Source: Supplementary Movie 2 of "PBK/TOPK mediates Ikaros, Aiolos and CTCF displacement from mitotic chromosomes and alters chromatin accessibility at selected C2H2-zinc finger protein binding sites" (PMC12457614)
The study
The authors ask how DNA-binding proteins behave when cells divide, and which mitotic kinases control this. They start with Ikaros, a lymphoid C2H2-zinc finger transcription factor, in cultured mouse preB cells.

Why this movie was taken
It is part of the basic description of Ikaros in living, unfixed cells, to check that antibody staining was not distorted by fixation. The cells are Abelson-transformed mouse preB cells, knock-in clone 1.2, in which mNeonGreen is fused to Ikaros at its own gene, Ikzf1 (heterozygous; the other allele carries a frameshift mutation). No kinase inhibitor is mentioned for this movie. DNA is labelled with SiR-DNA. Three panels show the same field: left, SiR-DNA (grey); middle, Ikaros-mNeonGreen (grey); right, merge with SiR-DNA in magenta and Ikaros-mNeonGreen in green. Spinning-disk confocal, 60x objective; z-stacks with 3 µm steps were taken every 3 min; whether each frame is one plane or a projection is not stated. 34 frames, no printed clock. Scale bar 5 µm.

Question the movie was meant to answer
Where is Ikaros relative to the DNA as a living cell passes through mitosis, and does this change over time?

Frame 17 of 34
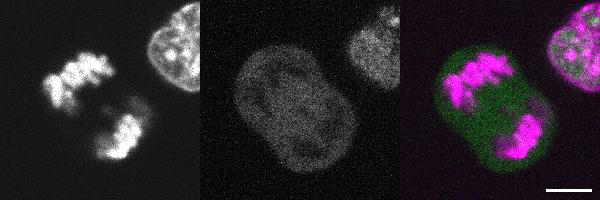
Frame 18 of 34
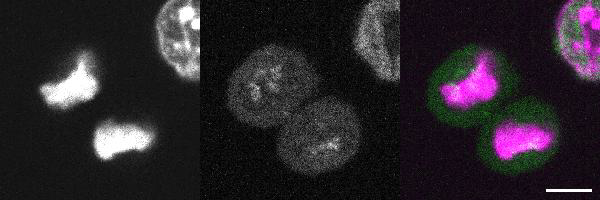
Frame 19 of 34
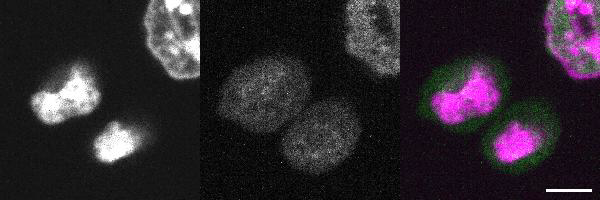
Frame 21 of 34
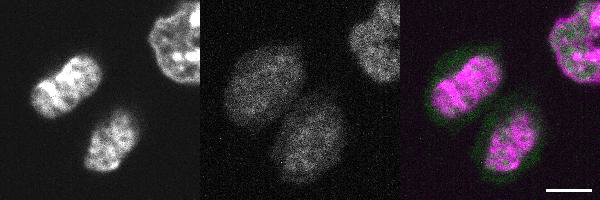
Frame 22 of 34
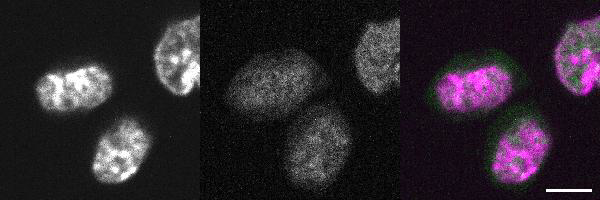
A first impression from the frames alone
Ikaros returns as a brief burst of bright patches on the poleward chromatin, which flatten out within 3 minutes. Seen: chromosomes are dark in the Ikaros channel in frame 17. In frame 18 both DNA masses carry discrete bright patches, several in one daughter and one elongated streak in the other. By frame 19 the patches have mostly evened out while Ikaros stays above the cytoplasmic level over the DNA. So the local peak falls while total return continues, which simple progressive import would not predict. Established: mouse centromeres lead in anaphase, and the poleward face of telophase chromatin is also where the 'core' domain of the reforming envelope (BAF, emerin) assembles. Inference: either newly DNA-competent Ikaros first loads onto its most abundant sites (pericentromeric repeats) and then redistributes, or it is briefly held at a core-like domain unrelated to satellite DNA. A focus shift is possible, but both daughters change together.

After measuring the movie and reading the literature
Ikaros flashes at centromeres, then spreads out
In all eight daughter cells of four filmed divisions, the DNA-binding protein Ikaros came back to the DNA as bright patches, probably around the centromeres, that lost contrast over the next 3-9 minutes, although whether Ikaros moved elsewhere or the DNA merely expanded is untested.

The site and the cause could not be tested directly: these movies have no centromere marker, no full stacks and no unbound-protein control. What can be tested is the sequence, and it holds.

In Movie 2 chromosomes are darker than cytoplasm in frame 17. One frame later both daughters carry bright Ikaros patches, and by frame 19 these have largely evened out. Bright-pixel level falls from 108 to 89 and from 121 to 87, while the mean over DNA stays at 54 or goes from 53 to 57. The three other movies, from three further clones, show dark chromosomes, then patches, then fading. From the first patchy frame to the next, bright-pixel level and contrast fall in eight of eight daughters, and the mean changes by only -9% to +8%. The median rises in six of eight. Bright pixels lean to the spindle pole in six of eight; Movie 3 is the exception.

Some measurements go the other way. Movie 1 fades slowly and one daughter stays patchy. In Movie 3 bright-pixel level later slightly passes its telophase peak in both daughters, after 36 min or more, and contrast returns in one. The drop is thus shown for the first minutes, not as a permanent state.

The likely site is pericentric chromatin. The paper says so for anaphase and telophase and shows it in fixed and live cells, including this clone. Removing PBK activity puts Ikaros on centromeric regions in metaphase, with no envelope forming, which argues against the reader's envelope-core alternative. Timing fits loss of active PBK in anaphase and dephosphorylation, probably by PP1.

Why the patches fade is open. Ikaros may accumulate elsewhere, or the chromatin may expand: mask area grows in six of eight daughters in the first step. Plane changes in stacks with 3 um steps could add to it, though eight of eight falling in the same step makes that alone unlikely.

The return as patches is in the paper. The nearest paper is the source itself, and only the fading is left as new; I found it neither described nor plotted there. A transient peak at mitotic exit followed by weakening is known for chromatin microcompartments. Older Ikaros papers that might describe early-G1 dispersal were out of reach.

Decisive test: fine-step stacks every 15-30 s with a satellite marker, measuring total Ikaros on and off satellites into S phase, with a DNA-binding mutant. Verdict: real and repeatable, ordinary in its first step, modestly new in its second.

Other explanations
1) Plane change (3 um stacks; plane or projection not stated): for: cells rotate, apparent area varies, contrast returns late in 3 of 8 daughters. Against: p98 and CV fall in the same step in 8 of 8. About 20% as sole cause of fading. 2) Decondensation diluting bound Ikaros: for: mask area grows in the first step in 6 of 8 daughters (Movie 2 d1 1723 to 2340 px), so it fits most of the data. Against: Movie 2 d2 mask shrinks (1536 to 1290) while p98 falls 28%. About 35% as main cause; not separated here from redistribution. 3) Envelope core domain (BAF/emerin): for: poleward face. Against: PBK inhibition or loss lights centromeric sites in metaphase, without an envelope; Movie 3 patches not poleward. About 5%; no envelope marker, so not tested directly. 4) Simple progressive import: predicts no local peak; contradicted by p98 in 8 of 8, although import clearly continues. 5) Noise, saturation, bleaching: cytosol null, unsaturated Ikaros in Movie 2, and near-constant mean argue against; bleaching was not measured separately. Under 3%.

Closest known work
PMC12457614 (source, opened in passages): nearest; same patches, pericentric assignment and mechanism. Left as new: only the loss of patch contrast over the following minutes. PMC4359306 (opened in passages): TOPK/PBK is the linker kinase, dephosphorylated at metaphase-anaphase, linkers dephosphorylated gradually in telophase; same timing logic, no live Ikaros patches; it describes Dovat 2002 on Ikaros linker phosphorylation. PMC12700819 (opened in passages): enhancer-promoter microcompartments peak in anaphase/telophase and weaken in G1, attributed partly to compaction; same transient shape, but chromatin contacts in erythroid cells. PMC5626720 (search result only, not opened): transcription spikes at mitotic exit. Source refs 16, 46, 54 on cell-cycle-dependent Ikaros binding were not available here and may already report dispersed Ikaros in early G1.

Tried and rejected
DNA/cytoplasm ratio: hides the patch peak and depends on faint cytoplasm. Colocalisation with SiR-DNA: signal partly saturated in telophase. Slice sum of Ikaros as total: mostly follows mask area (Movie 2 d1 93 to 125, d2 82 to 73), so it cannot prove redistribution or net return. My earlier statement that no daughter regains its peak: withdrawn after scoring Movie 3 frames 37-48. In that run tracking of Movie 3 daughter 2 jumped to daughter 1 from frame 40, so those later values are not used for daughter 2. Literature searches for early-G1 dispersal of Ikaros found no match.

